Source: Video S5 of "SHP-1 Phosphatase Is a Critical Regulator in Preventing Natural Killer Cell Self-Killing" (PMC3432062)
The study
The authors use lentiviral vectors carrying shRNA to lower SHP-1 in primary NK cells from the spleens of C57BL/6NCrl mice, grown in IL-2, and test what this does to the cells' function and viability.

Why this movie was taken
It is the specificity control for the SHP-1 knockdown movie. The NK cells carry an shRNA against EGFP (shEGFP), an irrelevant target, and were puromycin-selected. No separate target cells are described. Cells lie in a well in HBSS with 10% FCS and 50 U/ml IL-2 with 7AAD, a dye that enters dying cells and makes them appear red. No green cell dye is described for this sample; what gives the background its green tint is not stated. Single panel, 10X objective, no scale bar. The methods say one image every 25 s for up to 5 h; the printed clock runs from 0 to 04:59:17 over 293 frames, about 61 s per frame.

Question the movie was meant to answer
How do control-transduced NK cells behave towards one another over about 5 h, and does their 7AAD staining change?

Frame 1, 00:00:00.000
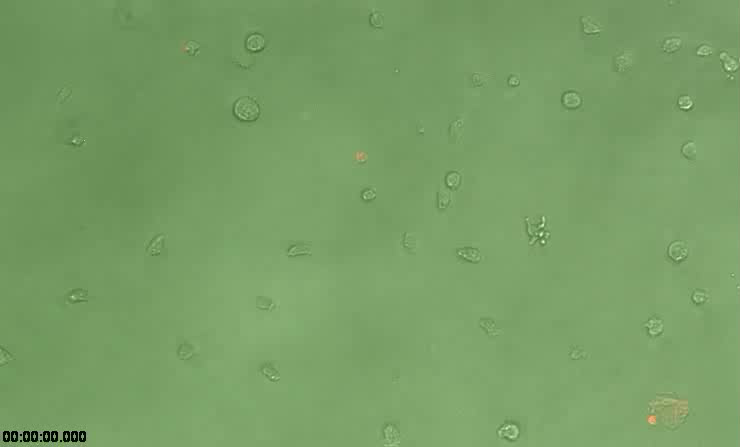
These are IL-2-grown primary mouse NK cells, lymphocytes that kill by forming a tight contact with a target and releasing perforin and granzymes into it. In NK cells generally, activating receptors drive this through kinase signalling, while inhibitory receptors that bind self MHC class I recruit phosphatases such as SHP-1 to shut that signalling down locally, which helps spare healthy neighbours. The shEGFP hairpin has no intended target here, so SHP-1 should remain and the brake should be intact. With no separate targets described, the only likely partners are other NK cells. The test is whether meetings between them stay harmless or end with a damaged membrane that lets 7AAD reach the DNA.

At the start, the cells are sparse and mostly single, with a few close pairs and no large clusters. Some are round, while others are elongated or tapered, a polarised shape that suggests crawling, though one frame cannot show movement. Most exclude 7AAD, so their membranes are intact. Stain marks only a small body mid-field, a spot beside one cell, and a large, flat, striated object with a bright spot near one corner, probably dead material or debris that predates filming. The branched, unstained body is probably debris too. These few positives set the baseline for later death.

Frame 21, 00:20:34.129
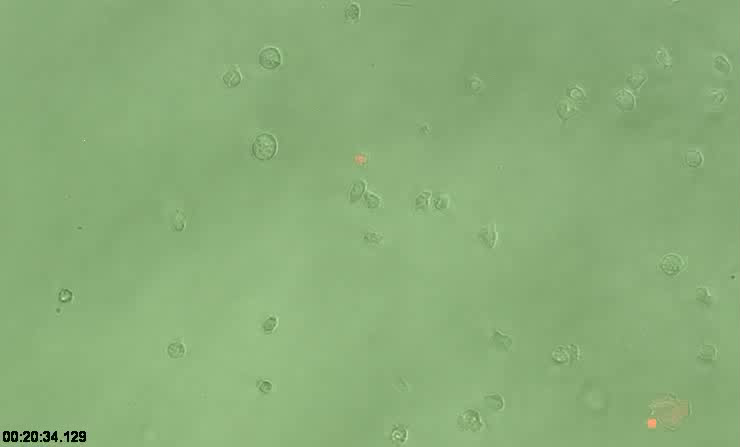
The control NK cells are crawling and meeting one another, so far without visible membrane damage. Tapered and rounded forms alternate in the same cells within minutes, which confirms the motility suggested earlier. Probably, actin-driven protrusion and myosin contraction reshape the cells as they probe the surface and their neighbours.

One small cell stays beside a larger round cell for several minutes, then moves slightly away, and both still exclude 7AAD. Two close pairs now lie near the stained mid-field body, also unstained. This is what an intact inhibitory brake would allow, though SHP-1 activity is not shown, and these contacts may be too brief to reveal slower killing.

A 7AAD-positive clump crosses the field over a few minutes and is gone by the end, most likely floating dead material rather than resident cells dying. The stained spot beside one cell and the branched body have also gone, fitting loose debris. The mid-field body and large flat object remain stained, with no lasting new positives.

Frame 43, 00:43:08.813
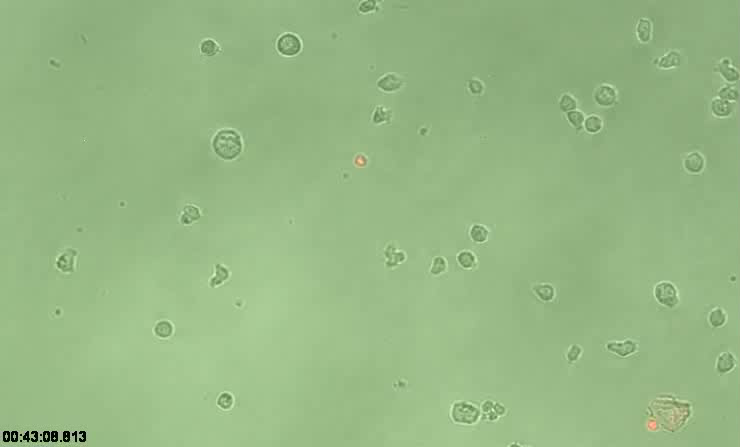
The control NK cells are now holding longer contacts with one another, still without any visible membrane damage. In the group around a larger round cell, the small cells draw into a short row by about 31 min. They rearrange over the next 10 min, ending as a chain of three with the large cell close by. Another large cell keeps small neighbours beside it for much of the interval, and all exclude 7AAD. These encounters partly answer the concern that earlier contacts were too brief, although touching does not prove a cytolytic synapse, and membrane failure could still follow later.

The pairs near the stained body come apart as their members crawl on. One cell lingers beside that body, probably a dead cell, then leaves unstained. Isolated cells switch between round, tapered and lobed shapes within minutes, probably through continued actomyosin remodelling. No resident cell becomes newly 7AAD-positive, which is compatible with intact inhibition but does not measure SHP-1 activity.

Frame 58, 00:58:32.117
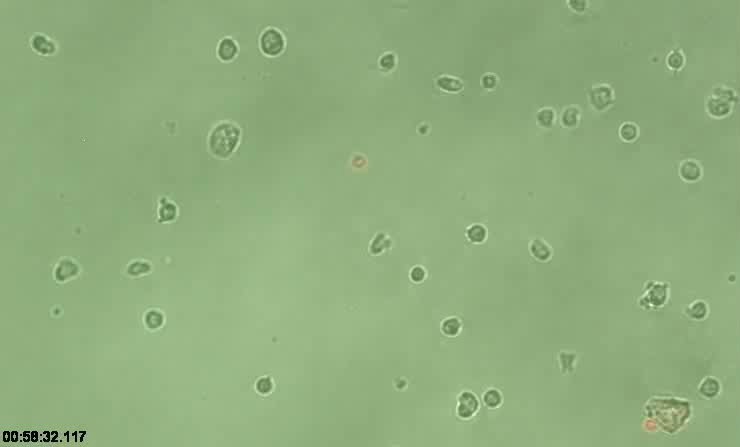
The control NK cells are now letting go of the contacts they made, and the partners leave intact. The chain of three beside the larger round cell opens over the interval, leaving all four cells separate. A pair above the stained body touches for several minutes and then parts, and the small group beside the large cell at the lower edge is reduced to a single, slightly separated neighbour. None of these cells takes up 7AAD, so the longer contacts noted earlier have not produced visible membrane failure so far. Easy detachment fits contacts that never became stable killing synapses, perhaps because inhibitory signalling limits adhesion and activation, but weak activation alone would look the same.

Crawling and shape change continue. One small cell has been spiky and irregular since about 45 min, and a larger one looks knobbly at the end. Ruffling, early blebbing or, for the larger cell, an attached neighbour could explain this; both remain unstained. The older 7AAD-positive bodies look paler together, which may only reflect focus.

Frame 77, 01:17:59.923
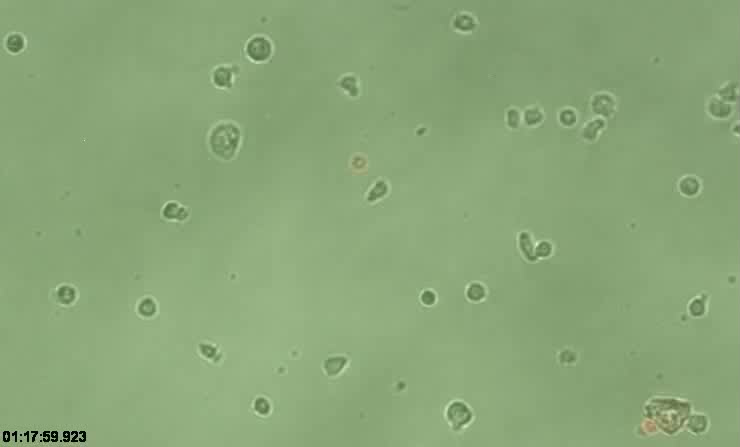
One cell in the control well now looks as if it is dying, while most of the others keep meeting and parting unharmed. The larger knobbly cell buds into a cluster of small vesicles by about 1:05 and is gone from its place by about 1:13. This favours blebbing over an attached neighbour. It stays 7AAD-negative while visible, as in early apoptosis, when myosin contraction bulges a still-intact membrane. A small cell sits close by, but the frames show no clear attack. Spontaneous death, fratricide or a passing damaged cell all remain possible.

The small spiky cell instead becomes smooth and round, then lobed, so it was probably ruffling. Two left-hand cells stay together for about 10 min and separate unstained. New contacts form below the stained mid-field body and beside the large cell in the upper row, so detachment is not a lasting shift. 7AAD-positive bodies appear only briefly, probably drifting through.

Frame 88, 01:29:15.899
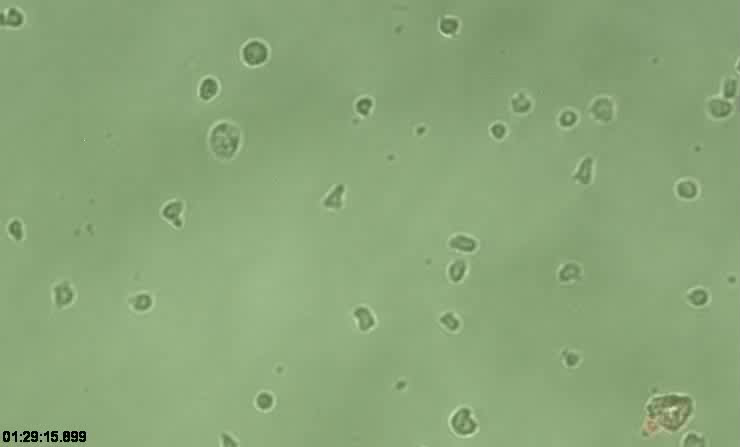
The control NK cells are still moving from partner to partner, and no contact in this interval leaves a resident cell 7AAD-positive. The elongated cell below mid-field lets go of its round partner by about 1:20. The freed partner later polarises and crawls too, and two cells of this loose group end side by side, both unstained. In the upper row, two small cells press together and then part, while the lobed cell leaves its large neighbour. Such rapid exchange fits scanning contacts that stop short of a stable killing synapse, though it cannot show whether SHP-1 is what limits them.

A crawling cell reaches the long-standing stained body at about 1:20 and occupies its place two minutes later, still unstained. The body was probably dislodged, since a stained particle then appears briefly higher in the field. Its loss therefore signals neither death nor recovery.

The two largest cells at upper left barely move, so motility is uneven across the culture.

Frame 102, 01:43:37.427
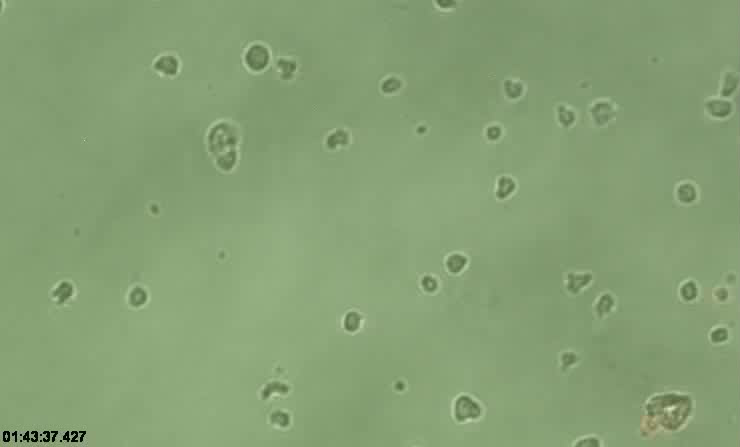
The control NK cells keep exchanging partners, and none of the followed cells becomes 7AAD-positive. The pair below mid-field touches at about 1:31 and parts by 1:34, both members briefly ruffled. One crawls away, while the other is joined by a third cell. To their right, two crawlers converge and stay close for the last 5 min or so.

The most persistent approach is at upper left, where a small cell crawls up to the largest, nearly stationary cell and by the end presses against or overlaps its lower side. The large cell keeps its outline and excludes 7AAD, but this contact is only minutes old, so delayed killing remains possible.

The large cell at the lower edge turns knobbly at about 1:36, then is smooth and round again by 1:41. Cortical contraction or ruffling can therefore reverse here, and bulging alone does not signal death. A faint, possibly 7AAD-positive body beside a right-hand cell at the end has no traced origin; similar ones have drifted past.

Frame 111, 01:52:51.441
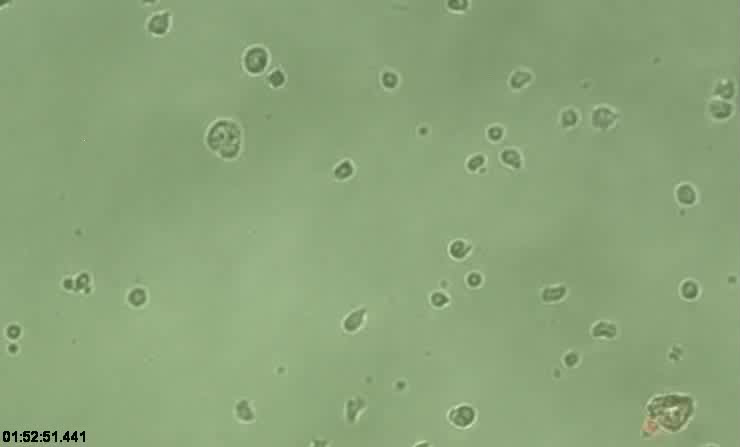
A second control NK cell now seems to be breaking up, and it does so with no visible attacker. The left-hand cell changes from irregular to a cluster of small bodies by about 1:48 and stays broken up, unlike the bulging that reversed earlier. It excludes 7AAD, and its nearest settled neighbour is several cell widths away. Probably this is spontaneous apoptosis with a still-sealed membrane, though a missed earlier encounter or passing fragments remain possible. A knobbly cell near the lower edge is also missing by the end, so its fate is unclear.

The contact on the largest upper-left cell lasts throughout and ends with the small cell almost within its outline. Overlap or tight adhesion fits better than killing so far, as neither takes up stain. Elsewhere, the converging right-hand pair touches and parts, and one crawler passes a small round cell, all unstained. The faint stained body noted at the end of the last interval was gone within a minute, supporting drift.

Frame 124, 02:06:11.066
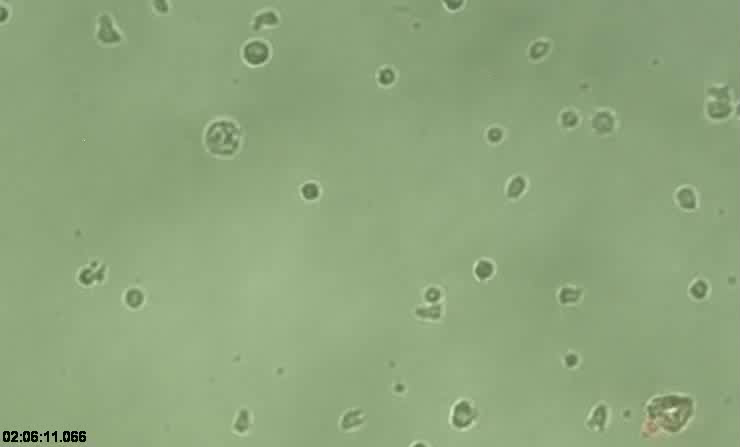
The control NK cells still make sustained contacts without killing that 7AAD can detect. In the upper row, a small cell appears to crawl around its large round neighbour, from below to the left and then on top, and lies just off it by the end. Both exclude stain. Such sliding fits scanning by a motile cell, since a killing synapse would usually stop migration and polarise the cell toward one spot. Below mid-field, another crawler reaches a small round cell and ends pressed against it, too recently to judge its outcome.

The small cell on the largest upper-left cell can no longer be told apart, although the host stays intact and unstained. It could lie over or under the host, have been internalised, or have left unnoticed.

The left-hand cell remains a rounded body with attached lobes, still 7AAD-negative almost 20 min later. Early apoptosis is possible, but the persistent rounded body makes complete break-up less certain. Several other small bodies vanish within two minutes, probably drifting rather than dying.

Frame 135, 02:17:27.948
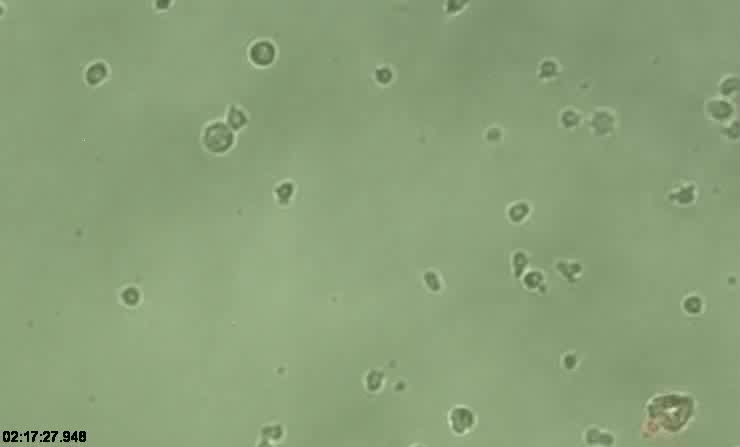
The control NK cells again part from close contacts intact, but one small round cell now fades as if its membrane is failing. This settled cell, in the upper right half, is one a crawler passed closely at about 1:50-1:56. It loses its bright rim and about a third of its contrast between about 2:08 and 2:14, then stays pale and in place. Leakage of cytoplasm would look like this. The delay could fit a lytic hit, but the contact was brief, spontaneous death is as likely, and no 7AAD is evident yet.

The small cell that disappeared against the largest upper-left cell apparently reappears at its edge by about 2:10, then separates into a tapered neighbour, still touching at the end. Both exclude 7AAD, so overlap or tight adhesion seems likelier than internalisation, although the emerging cell's identity is inferred.

Below mid-field, the pressed pair parts by 2:10, and one member contacts another motile cell by about 2:15, all unstained. The lobed left-hand cell leaves its place by 2:08, when a similar cluster appears higher up and then vanishes; its fate is unproven. The right-hand cell turns knobbly only at the end.

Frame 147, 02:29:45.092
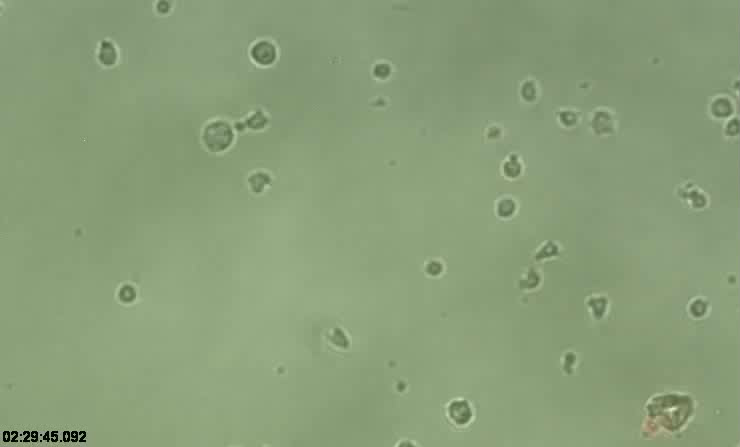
One resident control NK cell is now taking up 7AAD, the first seen to do so. The small cell in the upper right half that faded at 2:08-2:14 gains a faint stain from about 2:25 and stays where it was. Loss of contrast followed some 10 min later by slow staining fits a failing membrane and dye reaching the DNA. It has had no touching neighbour since a crawler left it at about 1:57, so spontaneous death and delayed killing both remain possible.

Other partners separate intact. At upper left, the small cell slides over the top of its large host by about 2:23, then down its right side, and ends pulled away with a small body between them, perhaps a tail (uropod) or a fragment. After roughly 45 minutes of contact, perhaps interrupted, both still exclude 7AAD.

Below mid-field, three cells press together at about 2:19, but only two can be told apart by 2:21; they stay close, reshaping and unstained. The right-hand cell stays knobbly or fragmented throughout, unlike the bulging that reversed earlier. Early apoptotic blebbing is likelier than brief ruffling, though it still excludes 7AAD and no attacker is evident.

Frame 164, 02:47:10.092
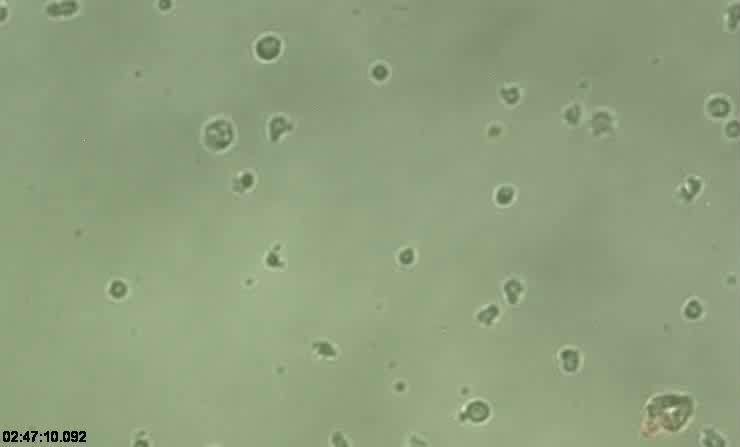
The control NK cells are still trading partners without lethal contact, while the small resident cell that faded and then stained now remains weakly 7AAD-positive. It stays pale and fixed in the upper right half, unlike the drifting positives, so it is most likely a dead or dying cell with a leaky membrane. Nothing touches it, and the cause of its death is not shown.

Below mid-field, the tapered cell leaves its partner, brushes the triangular cell and crawls down to a small cell by about 2:38. From 2:41 only one unstained outline remains there, so the small cell may be overlapped, engulfed or gone. The triangular cell meanwhile joins the partner left behind; they stay together about 8 min, then part slightly, intact.

At upper left, the small cell re-contacts its large host, then leaves by 2:41, so the earlier separation was only temporary; both exclude 7AAD. The right-hand cell remains knobbly and unstained, its lobes rearranging, which fits prolonged blebbing or two adherent cells.

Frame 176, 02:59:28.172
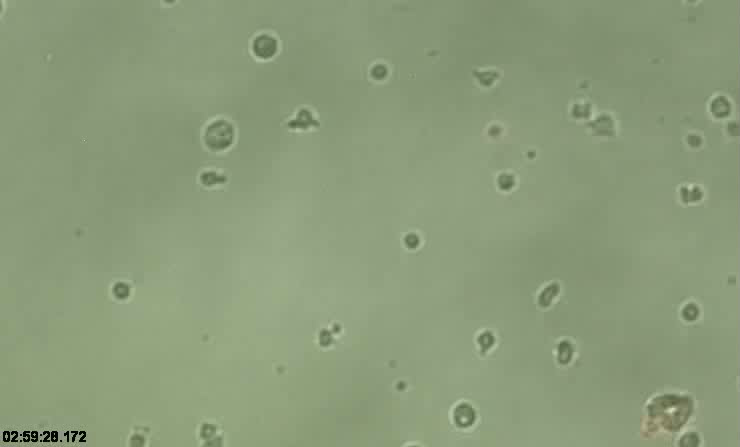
The control NK cells again end contacts without becoming 7AAD-positive, while two small cells bud. Below mid-field, the former partners crawl apart, one to the right and one downward. A lobed body lies against the lower cell at about 2:49 but is gone by 2:51, so it probably drifted past. At upper left, a small cell touches the underside of the large, nearly stationary cell from about 2:53 to 2:55, then pulls slightly away; both exclude stain. The large lower-edge cell also loses its small attached neighbour by 2:55 and stays intact.

The small round cell above mid-field grows small buds from about 2:51 and is smooth again by the end, with a separate particle nearby. It may have retracted a tail or blebs, or shed a fragment. Another cell, below and left of mid-field, stays fragmented from about 2:51. Early apoptosis is possible there, but its membrane still excludes 7AAD and no attacker is evident.

The pale resident cell that took up stain stays fixed and weakly positive, as expected after lasting membrane failure. The right-hand knobbly cell ends clearly two-lobed and unstained, leaving blebbing or paired cells unresolved.

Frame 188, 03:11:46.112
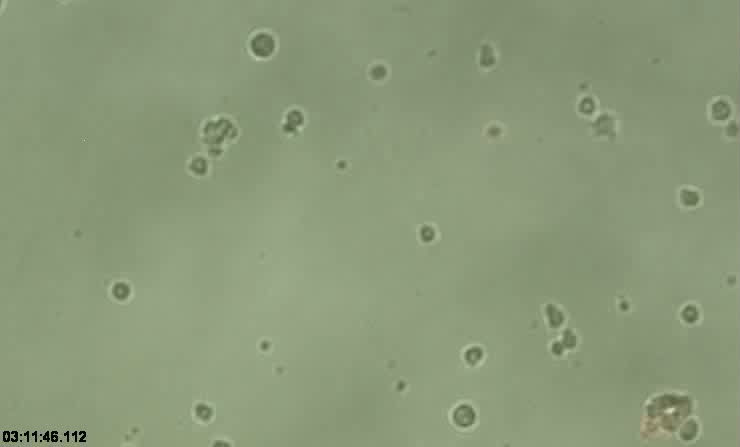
The largest upper-left cell, intact through hours of contact, abruptly becomes irregular at about 3:09 and breaks into lobes by 3:11. The small neighbour stretches up towards its underside just beforehand, reaching it at about 3:09, then sits just below with a small body between them. This reopens delayed killing, which the earlier harmless contacts had weakened. A lytic hit can trigger caspase-driven blebbing before 7AAD enters, but coincidental apoptosis or reversible contraction would look the same, and the cell is still unstained.

The right-hand knobbly cell draws into one compact, angular body by about 3:01 and then scarcely changes shape. Finished ruffling or a departed partner would allow this, but a cell that stops reshaping may also be dying, so its early apoptosis remains open. Below mid-field, two small cells stay together from about 3:05, and a third crawls down to touch them by the end, all unstained.

The fragmented cell left of them is gone by 3:05, and the budding cell above mid-field by about 3:10. Both probably moved or detached, with fates unknown. No further resident cell becomes 7AAD-positive.

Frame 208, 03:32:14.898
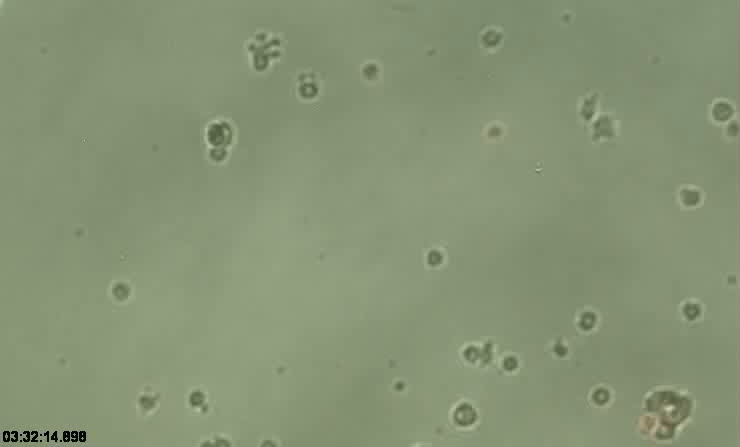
A second large cell now breaks up. The upper-row cell, the other nearly stationary giant, is smooth and round at about 3:21, then a cluster of lobes by 3:23. From about 3:28 it resolves into one smooth oval body beside a ring of small round ones, and it is still lobed at the end. Apoptotic blebbing around a surviving core would look like this, as would large reversible blebs; 7AAD is still excluded. No cell is pressed against it just beforehand, and the small cell below comes closer only afterwards, so a spontaneous change fits better than a fresh attack, though an earlier hit remains possible.

The first giant stays lobed against its small neighbour until about 3:30, then ends darker and more compact with one body below. That could be apoptotic shrinkage or reversal; it too is unstained.

Below mid-field, the trio disperses by 3:20. One crawler reaches the round cell to its left by 3:29; at the end, an irregular body and a separate small cell lie beside that cell, their identities unclear. Another turns three-lobed at 3:25 but is round again by 3:32, so lobing in crawlers is still reversible.

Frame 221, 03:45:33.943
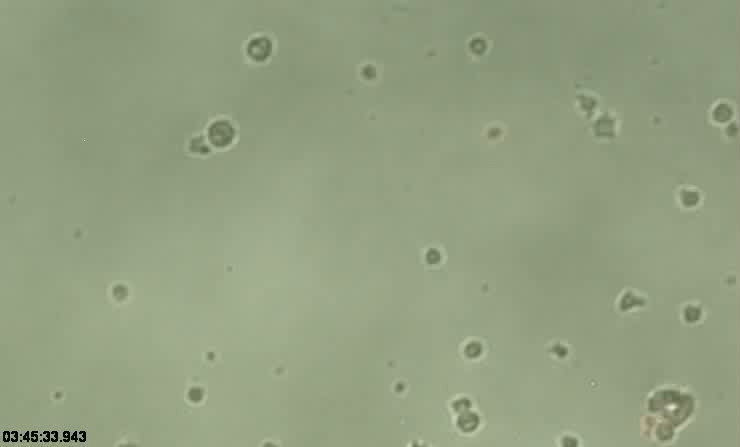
Both giant cells have rounded up again, so their dramatic lobing was reversible. The upper-row giant is still lobed at 3:34, draws into one body with a small bump by 3:36, and is smooth and round from about 3:39. The upper-left giant is irregular at 3:34 and round by 3:36. Each regains about its former size, so little was lost. Transient myosin-driven blebbing, or small cells clinging on top, would fit better than completed apoptosis. Recovery does not exclude sublethal damage: in neuronal cells, even profound blebbing can reverse before cytochrome c is released (PMC10329692). The upper-left giant's small partner shifts to its lower-left side and stays attached, both excluding 7AAD, so delayed killing is less likely but not ruled out.

Below mid-field, the irregular body beside the round cell proves to be a crawling cell. It slides to the cell's lower side, leaves by 3:39, and rests against the large lower-edge cell from about 3:41, all unstained. The right-hand crawler also keeps moving. Several round bodies seen only at 3:34 probably drifted through, so the loss of the upper-row giant's small neighbour by 3:36 need not mean death.

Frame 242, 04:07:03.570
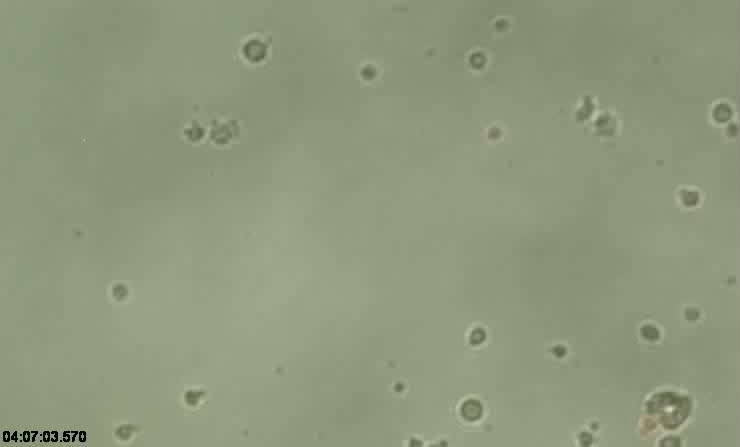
The upper-left giant now collapses abruptly. It is smooth, round and dark beside its small partner at 4:05, and a minute later is pale, lobed and about a quarter smaller in outline. Its earlier lobing kept strong contrast; this sudden paling looks more like contents leaking through a failed membrane. The partner has stayed against or close beside it for most of the past hour, so delayed killing is a serious possibility, but spontaneous death after the earlier blebbing would look the same. Neither cell shows clear 7AAD yet.

The compact, unchanging right-hand cell becomes faintly 7AAD-positive from about 3:55, with nothing touching it, while active crawlers stay unstained. A small cell below it loses contrast and its bright rim between about 4:00 and 4:03 and stays pale, with the nearby crawler still separate. That may be a third failing membrane, though no 7AAD is evident in it.

Other contacts end harmlessly. The crawler on the large lower-edge cell slides off to the left by about 4:00, leaving it intact. A long-round mid-field cell turns irregular by 4:02, then apparently moves rapidly upward past the small stained cell. A 7AAD-positive body on the left appears in different places at 4:04 and 4:05, so it probably drifted.

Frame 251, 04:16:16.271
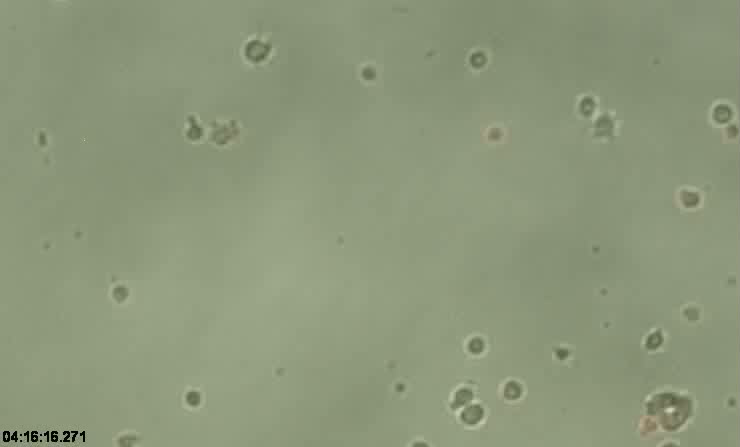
The collapsed upper-left giant is now taking up 7AAD. It stays lobed and pale, and a faint stain appears in it from about 4:10 and strengthens to the end, while its changeable small partner beside it stays unstained. Collapse first and dye some minutes later marks a failed membrane rather than recurrent blebbing. The partner's long contact makes killing possible, but no attack is shown.

Elsewhere contacts look harmless so far. A crawler enters from the lower edge at about 4:10, reaches the large lower-edge cell by 4:12, then works around its left side to lie on top by 4:16. The host stays smooth without clear stain, and as with earlier crawlers this sliding suggests weak, renewable adhesion, although the contact is only minutes old. A faintly stained third cell appears close by at the end, its origin untraced.

The compact right-hand cell holds its faint stain. The pale small cell below it stays in place, at most equivocally tinted, so detachment is unlikely. The right-hand crawler cycles through oval, lobed, round and tapered shapes while barely moving and remains unstained, and the irregular cell of the upper-right pair becomes rounder.

